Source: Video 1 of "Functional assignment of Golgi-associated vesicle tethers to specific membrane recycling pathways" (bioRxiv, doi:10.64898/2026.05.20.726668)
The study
The authors ask which vesicle tethers serve which membrane recycling pathways at the Golgi of budding yeast (Saccharomyces cerevisiae), whose cisternae are not stacked and can be followed individually. One approach is kinetic mapping: two tagged Golgi proteins are filmed in live cells and their fluorescence on single cisternae is measured over time.

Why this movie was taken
It is a representative kinetic-mapping movie, without rapamycin or ectopic tether localization. Red is HaloTag-Imh1, a golgin tether (peripheral membrane protein) tagged at its N-terminus and expressed from its native promoter alongside untagged Imh1. Green is Kex2-GFP, a resident Golgi transmembrane protein. The grey image shows cell outlines (imaging mode not stated). Each frame is an average projection of a confocal z-stack, 2 s apart, at 23°C. Upper panel: complete projection. Lower panel: same field edited to include only one tracked cisterna. Printed clock (min:s, 00:00 to 01:46): time relative to first detection of that cisterna. No scale bar is evident in the supplied frames.

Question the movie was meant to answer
When is each of the two proteins present on a single cisterna, and how do their timings compare?

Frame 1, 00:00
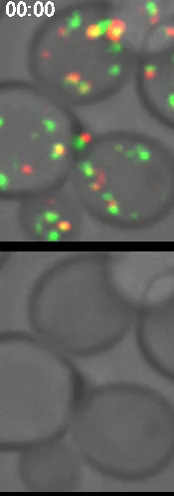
In these budding yeast cells the Golgi is a scatter of separate cisternae, each maturing on its own schedule. Other work shows that a cisterna keeps its identity while its resident proteins change: vesicles deliver and retrieve transmembrane proteins such as the processing protease Kex2, while peripheral proteins bind from the cytosol and later let go. Imh1 is one of these, a long coiled-coil golgin known to be recruited to late Golgi membranes by the GTPase Arl1 (PMC10908827) and thought to capture vesicles there. Following both proteins on one cisterna will show whether the tether is present when Kex2 arrives, or only later.

The population is unsynchronized, so the cells hold cisternae in several states at once. Many spots carry Kex2 without visible Imh1, others carry both, and a few are mostly Imh1, including a dim curved structure in the lower-right cell. This mix is what staggered, partly overlapping residence would produce, but one snapshot cannot say which protein comes first. Because the z-stack is projected, some overlap or contact may join cisternae at different depths. The isolated cisterna is not yet discernible in the edited panel, so it has little or no detectable Kex2 or Imh1 at time zero.

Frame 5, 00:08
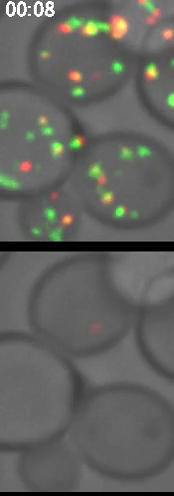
The tracked cisterna in the upper cell is acquiring Imh1 before any Kex2 can be seen on it. A faint Imh1 spot is discernible by 00:04, dips at 00:06 and is a little clearer at 00:08, as it drifts inward from the cell edge. It is still far dimmer than mature Imh1 cisternae nearby, so probably only the first golgin molecules have bound, though faint Kex2 could escape detection.

Imh1-only spots therefore need not be cisternae that have already lost Kex2; some may be young ones awaiting it. If so, the tether would be in place before vesicles bring Kex2, although order alone does not show that Imh1 captures them. Near the left edge of the same cell, another spot goes from mostly Imh1 to mixed by 00:08, which fits that order, but a faint Kex2 structure beside it at 00:06 could simply have overlapped it.

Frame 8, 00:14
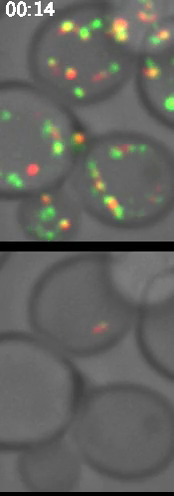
The tracked cisterna is now starting to receive Kex2, several seconds after its first Imh1. A trace of Kex2 may be present at one edge at 00:10. At 00:12 Kex2 is the clearer signal while Imh1 nearly vanishes, and by 00:14 Imh1 is back, brighter and elongated, with Kex2 at one end. A loss and recovery within 4 s is more likely a small, moving structure sampled unevenly through the z-stack than real unbinding, so the onset is best read as a range, 00:10 to 00:14.

Kex2 spans the membrane, so it probably arrives in vesicles recycled from older cisternae. A Kex2-rich neighbour lies very close at 00:10 and could add stray signal. In the small bottom cell, a dim Imh1-only spot also gains Kex2 by 00:14, supporting the same order, although another Kex2 structure lies nearby. The bright Imh1 spot in the left cell stays without visible Kex2, so its stage is unresolved.

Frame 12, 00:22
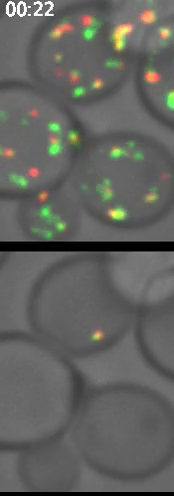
The tracked cisterna is becoming a compartment that carries both proteins, as Kex2 builds up on membrane already occupied by Imh1. It is compact and almost entirely Imh1 at 00:16, dim in both signals at 00:18, then clearly mixed at 00:20 and 00:22. The dip at 00:18 is in Imh1 alone, while Kex2, still weak, is if anything slightly higher. Imh1 is fully back 2 s later, so uneven sampling of a structure that has just moved toward the cell edge still explains the dip better than release and rebinding. Because Kex2 is so weak at 00:16, its sustained rise probably begins nearer 00:18, later than my earlier range, and the earlier traces may have been a small first delivery or the neighbour's signal.

By 00:22 Kex2 and Imh1 peak slightly apart, which could mean distinct membrane regions, or movement between exposures if the two channels were not captured together.

In the small bottom cell, the upper Imh1 spot looks nearly Kex2-free again at 00:16 and 00:18, so it was weak support for the order I proposed. The left cell's bright Imh1 spot still shows no clear Kex2, apart from a faint trace at 00:18.

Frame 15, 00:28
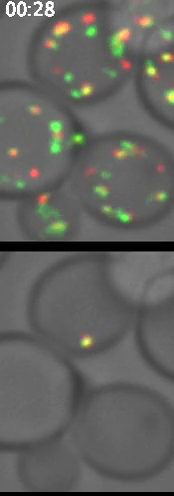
The tracked cisterna is now well established as a compartment carrying both proteins. Kex2 remains on it throughout, and by 00:28 the two signals are bright and largely overlapping. The gain is uneven: Kex2 dominates at 00:24, Imh1 at 00:26, and they are nearly matched at 00:28. Because Kex2 spans the membrane, such quick swings are more likely sampling of a moving structure than real loss and reloading; the underlying trend is probably continued vesicle delivery while Imh1 stays bound. The slight offset between the proteins changes from frame to frame, so it gives little support for the stable membrane regions I considered earlier. A Kex2-only cisterna stays close beside it and could add some signal.

In the left cell, a dim Imh1 spot near the top gains Kex2 by 00:24 and keeps it through 00:28, independently favouring tether first. That cell's bright Imh1 spot fades at 00:26 and recovers by 00:28, still without clear Kex2, showing how far sampling alone can shift a signal.

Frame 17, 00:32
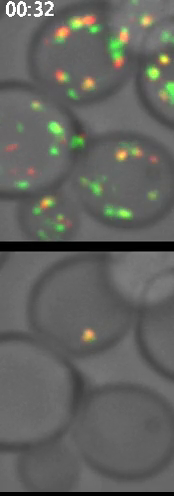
The tracked cisterna continues to hold both proteins, with Imh1 now the stronger signal: at 00:30 it is bright in Imh1 with weaker Kex2, and at 00:32 Imh1 is slightly dimmer but still leads. This balance is no further out than earlier swings, so it shows neither Kex2 leaving nor a fresh burst of tether. More informatively, the cisterna drifts inward and separates from its Kex2-only neighbour by 00:32, yet keeps its Kex2. That signal therefore belongs largely to the cisterna itself, probably as protease delivered by vesicles.

In the left cell, the spot near the top moves from mainly Imh1 toward Kex2 by 00:32, strengthening the tether-first order. The bright Imh1 spot lower down dims across both frames without clear Kex2; the golgin may be unbinding, but it recovered from an earlier dip. Near the left edge of the upper cell, an Imh1 spot and a separate Kex2 spot come to overlap, a reminder that contact can mimic acquisition.

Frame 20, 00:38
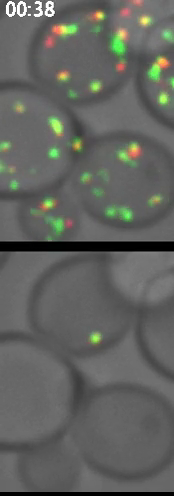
The tracked cisterna is shifting from Imh1-rich to Kex2-rich, the first change in balance that runs the same way over successive frames. Imh1 is at its strongest yet at 00:34, extending beyond Kex2 at one end; Kex2 then leads slightly at 00:36 and clearly at 00:38, when Imh1 has fallen by nearly two-thirds. Kex2 itself rises by about half at 00:36 and stays there, so continued vesicle delivery and the first release of Imh1 could both contribute. Release would fit a peripheral golgin, which can return to the cytosol while transmembrane Kex2 stays in the membrane. Because earlier swings reversed, 00:38 is only a provisional start for Imh1's departure.

In the right-hand cell, a mixed cisterna becomes similarly Kex2-rich by 00:38, although a Kex2 structure lay against it earlier. In the left cell, the long-lived bright Imh1 spot has vanished by 00:36 without ever gaining clear Kex2. It may have dropped its tether early or moved out of view, and it does not fit a simple sequence of tether then protease. That cell's upper spot is mostly Imh1 again at 00:34, then faint and mixed, so its shift at 00:32 was weaker support for tether-first than I suggested.

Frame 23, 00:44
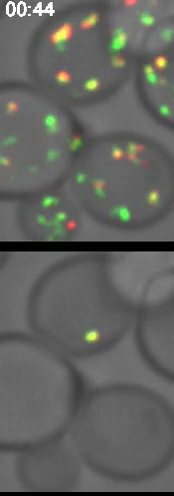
The tracked cisterna is still in its shared phase, with Imh1 and Kex2 both abundant. Imh1 strengthens again at one end at 00:40, the two proteins are bright and nearly matched at 00:42, and at 00:44 Kex2 leads only slightly. My provisional start of Imh1 departure at 00:38 was therefore wrong. The tether probably remains bound, perhaps exchanging with the cytosol, while Kex2 is held at a high level.

Other cisternae seem to be further along. In the right-hand cell, the compact mixed cisterna becomes almost purely Kex2 by 00:44, and in the left cell the large elongated one loses its remaining Imh1 by 00:42. The upper spot in the small bottom cell makes the same change, though there an overlapping Imh1 structure may simply have moved off. Together they suggest that Imh1 is released to the cytosol while transmembrane Kex2 stays until vesicles carry it away. On this reading, some Kex2-only spots are cisternae that have already lost the tether, rather than ones awaiting it.

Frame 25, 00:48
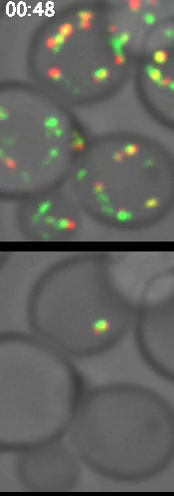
The tracked cisterna remains rich in both proteins, with the balance tipping toward Kex2. The two largely overlap at 00:46 as it moves inward; by 00:48 Kex2 leads, and the weaker Imh1 shows partly as a fringe along its edges. This could be the start of Imh1 release, with transmembrane Kex2 staying behind, but the similar shift at 00:38 reversed, so I would not date departure yet. An Imh1 fringe also need not be a separate domain, since motion between exposures could create it.

In the right-hand cell, a bright, well-separated cisterna shifts from Imh1-leaning to nearly matched by 00:48. That direction fits Kex2 loading onto membrane already holding Imh1, though two frames cannot exclude sampling.

In the small bottom cell, the Imh1 spot appears mixed at 00:46 but sits mostly beside a Kex2 structure at 00:48. This was probably brief overlap between neighbours, rather than acquisition of Kex2.

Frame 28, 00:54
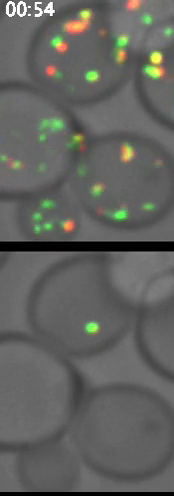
The tracked cisterna is probably beginning to release Imh1 while keeping its Kex2. From 00:50 Kex2 leads in every frame. Imh1 recovers somewhat at 00:52, but by 00:54 it is a minor overlapping signal and its fringe has almost gone. Kex2 stays bright and no other cisterna lies close by, so departure of a neighbour cannot explain the change. Return of peripheral Imh1 to the cytosol, with transmembrane Kex2 left behind, fits best, though a rebound is still possible.

In the lower-right cell, the isolated mixed cisterna near the right edge becomes largely Kex2 by 00:52 and stays so at 00:54, supporting the same order of loss. At the other end of the sequence, an Imh1-rich cisterna far to the left in the left cell shows Kex2 by 00:54 as its Imh1 dims. It is not the bright Imh1 spot that vanished earlier, and a Kex2 structure lies against it at 00:52, so it favours tether first only weakly. The small bottom cell's Imh1 spot appears mixed at 00:50 and 00:52 and retains some Kex2 at 00:54, so my brief-overlap reading was too firm.

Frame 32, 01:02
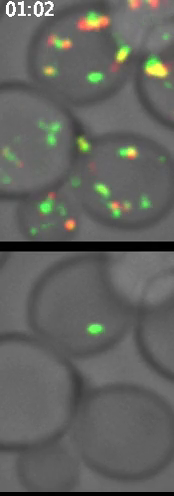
The tracked cisterna has now lost its Imh1 and kept its Kex2, so the release suspected at 00:54 is real. From 00:56 through 01:02, four successive frames, it is bright in Kex2 with no more than traces of Imh1, under a tenth of the tether's highest level. Uneven sampling would have dimmed Kex2 too, and bleaching would not spare the Imh1 still bright on other cisternae in the same cell. Clear Imh1 thus lasts from about 00:04 to 00:54, some 50 s. Its final decline takes roughly 10 s, with most of the remainder gone between 00:54 and 00:56. Such a fast, selective loss fits a peripheral golgin returning to the cytosol, probably because active Arl1 falls on this membrane. Kex2 needs vesicles to leave, and its retrieval has not visibly begun.

In the lower-right cell, a cisterna with Imh1 at one end becomes mainly Kex2 at 01:02, keeping some Imh1, the same direction but only one frame. The small bottom cell's Imh1 spot stays Imh1-dominated, so its Kex2 loading remains unconfirmed.

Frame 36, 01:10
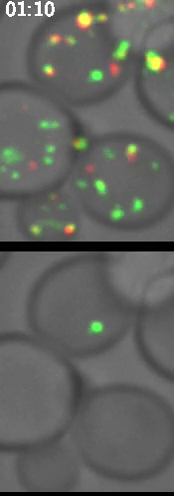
The tracked cisterna is in a Kex2-only phase: Imh1 has not returned, and the protease remains abundant about 16 s after the tether's last clear signal. A faint Imh1 trace at its edge at 01:04 does not persist. By 01:08 to 01:10 it has become rounder and more compact, with Kex2 still bright, so retrieval into vesicles has at most begun. Tether release and Kex2 departure are therefore separate steps here. The shape change may reflect only the membrane turning.

In the lower-right cell, a dim Imh1 spot with no visible Kex2 strengthens after 01:04 and persists through 01:10, probably another cisterna recruiting the golgin first. That cell's central elongated cisterna, Kex2-rich at 01:02, shows clear Imh1 again at 01:04 and 01:06 before returning to mainly Kex2 by 01:10, so 01:02 was too early to date any loss there. The small bottom cell's Imh1 spot gains Kex2 only at 01:10, when a faint Kex2 structure lies nearby, leaving delivery or overlap possible.

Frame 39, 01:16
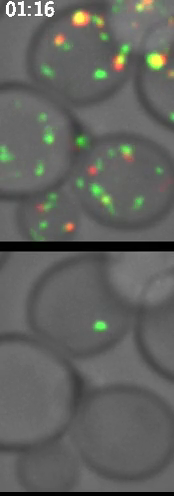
The tracked cisterna remains in its Kex2-only phase: no Imh1 rebinds through 01:16, about 22 s after the tether's last clear signal, and Kex2 stays bright. The cisterna flattens again after its rounder form at 01:10, so that compaction was probably the membrane turning or moving, not a maturation step. Slight narrowing by 01:16 could hint at the first Kex2 retrieval, but is too small to call.

In the left cell, a dim Imh1 spot disappears by 01:14, while an elongated Kex2 structure remains in that area. This fits the same order of loss, although the two may have been separate neighbours.

In the lower-right cell, the Imh1-only spot looks stretched at 01:14, then compact and brighter at 01:16 with faint Kex2 beside it, so the tether is probably still accumulating and the Kex2 may be only a neighbour. Nearby, the lowest Kex2-rich cisterna gains Imh1 at 01:12, loses most of it at 01:14 and appears mixed again at 01:16; as it shifts against another cisterna, uneven sampling or overlap explains this better than repeated binding.

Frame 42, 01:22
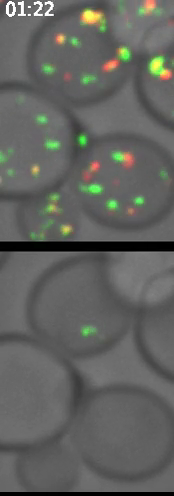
The tracked cisterna is probably starting to lose Kex2. The protease is compact and bright at 01:18 and 01:20, but its total signal slips to about 70% of its plateau by 01:20, and at 01:22 it is dimmer still, about half, and spread into an uneven, elongated patch. Retrieval of Kex2 into vesicles would produce such a gradual decline, although the sudden spreading at 01:22 could partly reflect sampling of a moving structure. Imh1 has not returned, so Kex2 has outlasted the tether's last clear signal by nearly 30 s.

In the small bottom cell, the lower Imh1 spot is mixed in three successive frames from 01:18, while a Kex2 structure nearby stays separate at first. This makes delivery onto tether-bearing membrane more likely than my earlier notes could establish. In the upper cell, a weak Imh1 spot without visible Kex2 flickers from 01:18 to 01:22, close to where one was brighter at 01:14 and lost at 01:16; it may be a new cisterna beginning the same sequence, but it has not built up steadily. Against this order, a Kex2 spot low in the left cell shows Imh1 at 01:22; overlap with another cisterna is possible.

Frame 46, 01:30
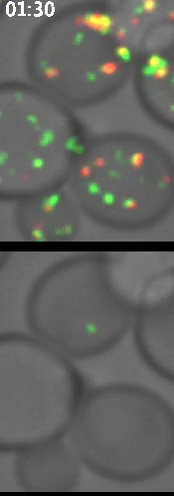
The tracked cisterna is now losing Kex2, well after its Imh1 left. The protease is dim and spread at 01:24, compact and bright at 01:26, weaker at 01:28 and reduced to a small, faint spot by 01:30. The rebound at 01:26 shows that sampling exaggerated the dip, but it reaches only about 60% of the earlier plateau, so a real decline was already under way, as expected if vesicles are retrieving Kex2. By 01:30 only about a quarter remains, and Imh1 does not return.

In the lower-right cell, the large Imh1-rich cisterna visibly gains Kex2 by 01:30, after the Kex2 neighbour beside it has separated and dimmed. Overlap explains this poorly, so it is good support for tether first. Kex2 could be recycling from older membrane to younger, but no carrier is seen.

The small bottom cell's lower spot, mixed at 01:24, has lost most of its Imh1 by 01:30. The left cell's mixed spot also becomes mainly Kex2 by 01:30, so its Imh1 at 01:22 no longer argues against the order. The upper cell's young Imh1 spot reaches a Kex2 structure at 01:28, leaving its later mixing ambiguous.

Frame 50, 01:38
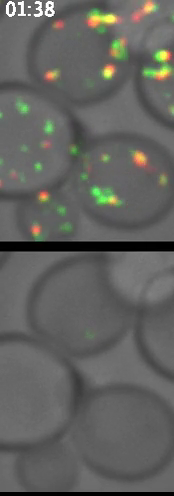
The tracked cisterna has now lost nearly all its Kex2. The protease fades at 01:32, partly recovers at 01:34, then drops to a barely detectable trace at 01:36 and 01:38. Kex2 stays bright on other cisternae in the same cell, so bleaching cannot explain the loss. Retrieval into vesicles is the likely route, though no carrier is seen. On this cisterna Imh1 therefore arrives first, overlaps Kex2 and leaves about 40 s before Kex2 is nearly gone. The tether could serve Kex2 arrival, but is undetectable throughout the decline in Kex2.

In the upper cell, a bright Imh1-rich cisterna near the right side shows substantial Kex2 by 01:38, after swinging back to mostly Imh1 at 01:36. In the lower-right cell, an Imh1 spot at the right edge becomes mixed by 01:38; faint Kex2 lay near it at 01:30. Both favour tether first. That cell's large cisterna keeps the Kex2 it has gained through 01:38; it looks more Imh1-rich than at 01:34 because Imh1 is brighter, not because Kex2 has gone.

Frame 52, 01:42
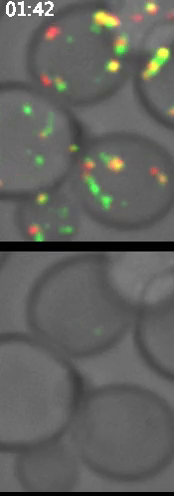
The tracked cisterna has nearly completed its loss of Kex2, and only a residue remains. The protease is barely detectable at 01:40 and a faint trace at 01:42, with no Imh1. That slight return is within the flicker, so it is not renewed delivery. A few Kex2 molecules probably still await retrieval some 48 s after the tether's last clear signal.

Younger cisternae are meanwhile filling with Kex2. The upper cell's bright cisterna goes from partly Imh1 to evenly mixed by 01:42, with its Imh1 nearly unchanged, so Kex2 is being added rather than tether lost. In the lower-right cell, the large Imh1-rich cisterna is strongly mixed at 01:40 while its Kex2 neighbour is still separate, and remains mixed when that neighbour touches it at 01:42. Both support tether first.

Low in the upper cell, the young Imh1 spot separates from a mainly Kex2 structure by 01:42, so its earlier mixing was probably largely overlap.

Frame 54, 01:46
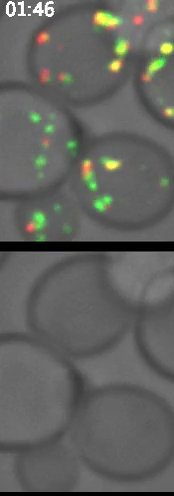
The tracked cisterna has now completed its Kex2 phase: only a barely visible trace remains at 01:44, and neither protein is detectable at 01:46. Vesicles have probably retrieved the last Kex2. The membrane itself need not be gone, since only these two markers report on it.

On this cisterna, Imh1 was clear from about 00:04 to 00:54. Kex2 began between 00:10 and 00:18 and left its last trace at about 01:44, so it lagged the tether by roughly 10 s on arrival and outlasted it by about 50 s. Judged at half their plateau levels instead, Kex2 trails by about 12 s on the way up and 35 s on the way down. Imh1 is therefore in place to capture vesicles while Kex2 accumulates, and absent during Kex2's loss. That timing is compatible with a role in Kex2 delivery, but does not prove it.

Elsewhere, a small structure at the left cell's edge is Kex2-only at 01:44 and 01:46, but it has flickered between mixed and Kex2-rich, so this adds nothing on order. In the upper cell, the young lower-left Imh1 spot still lacks clear Kex2.

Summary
Yeast Golgi cisternae mature individually: peripheral proteins bind from the cytosol and let go, while transmembrane proteins such as Kex2 are known from other work to come and go mainly in vesicles. In the upper cell, the tracked cisterna recruits Imh1 by about 00:04. Kex2 gives possible traces at 00:10–00:14 and is clearly sustained from about 00:18–00:20. Both proteins are abundant from about 00:28 to 00:48, with Imh1 peaking near 00:34 and Kex2 reaching its plateau only at about 00:46; fluctuations are probably caused by uneven sampling of a small moving structure. Imh1 then declines, is last clear at 00:54 and from 00:56 is reduced to traces that are gone after 01:04. Kex2 holds its plateau until about 01:10–01:14, falls gradually to half by about 01:26, with flicker, and is undetectable by 01:46. Imh1 probably returned to the cytosol, whereas vesicles probably carried Kex2 away; no vesicle was seen. Neighbouring cisternae ran on staggered schedules. The small bottom cell's lower spot went from Imh1-rich (to 01:16) through mixed to Kex2-only by about 01:32, and bright Imh1 cisternae in the upper and lower-right cells filled with Kex2 late in the movie. Overlap made many others ambiguous, and one bright Imh1 spot in the left cell vanished by 00:36 without clear Kex2.

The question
The movie answers this clearly for one cisterna and only partly for the population. Imh1 is clear from about 00:04 to 00:54, roughly 50 s. Kex2 is detectable from between 00:10 and 00:18 to about 01:44, roughly 85–95 s. Imh1 therefore appears about 10 s earlier, and its last clear signal comes about 50 s before the last trace of Kex2. At half of plateau level, the lags are about 12 s on arrival and 35 s on departure; the brightest signal is clipped in the display, so these are approximate. The order of departure is secure: 00:56–01:02 show bright Kex2 with hardly any Imh1. The order of first detection is less secure, resting on faint signals at 00:04–00:20 and on detection sensitivity. Frame 00:28 shows the shared phase and 01:10 the Kex2-only phase. The timing is compatible with Imh1 helping Kex2 arrive, but does not test tethering.

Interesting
1. Imh1 leaves within roughly 10 s while Kex2 stays bright. This could reflect a switch, perhaps loss of active Arl1, which is known to recruit Imh1 (PMC10908827). I am confident of the loss, but the cause is a guess. Imaging Arl1 with Imh1, and repeating with Arl1 regulators altered, would test it.

2. Kex2 remains near its plateau for about 15–20 s after Imh1 leaves, before declining. Delivery and retrieval may balance, or retrieval may start late. I am moderately confident of the delay, given the flicker, the clipped signal and a single cisterna. Photobleaching Kex2 on a cisterna that has just lost Imh1 would reveal continuing delivery. Kex2 is known to recycle through the AP-1 and Ent5 clathrin adaptors (PMC12458367), so filming Imh1, Kex2 and AP-1 together would show whether retrieval starts as the tether leaves.

3. The left cell's bright Imh1 spot lasts from the start to about 00:34 and then vanishes without clear Kex2, whereas Kex2 is evident on the tracked cisterna within about 15 s. Tether recruitment may not be enough for Kex2 loading. Confidence is low, because one spot may not be one cisterna throughout and it may have moved out of view. Measuring Kex2 gain across many isolated Imh1-positive cisternae, with an early Golgi marker, would test this.

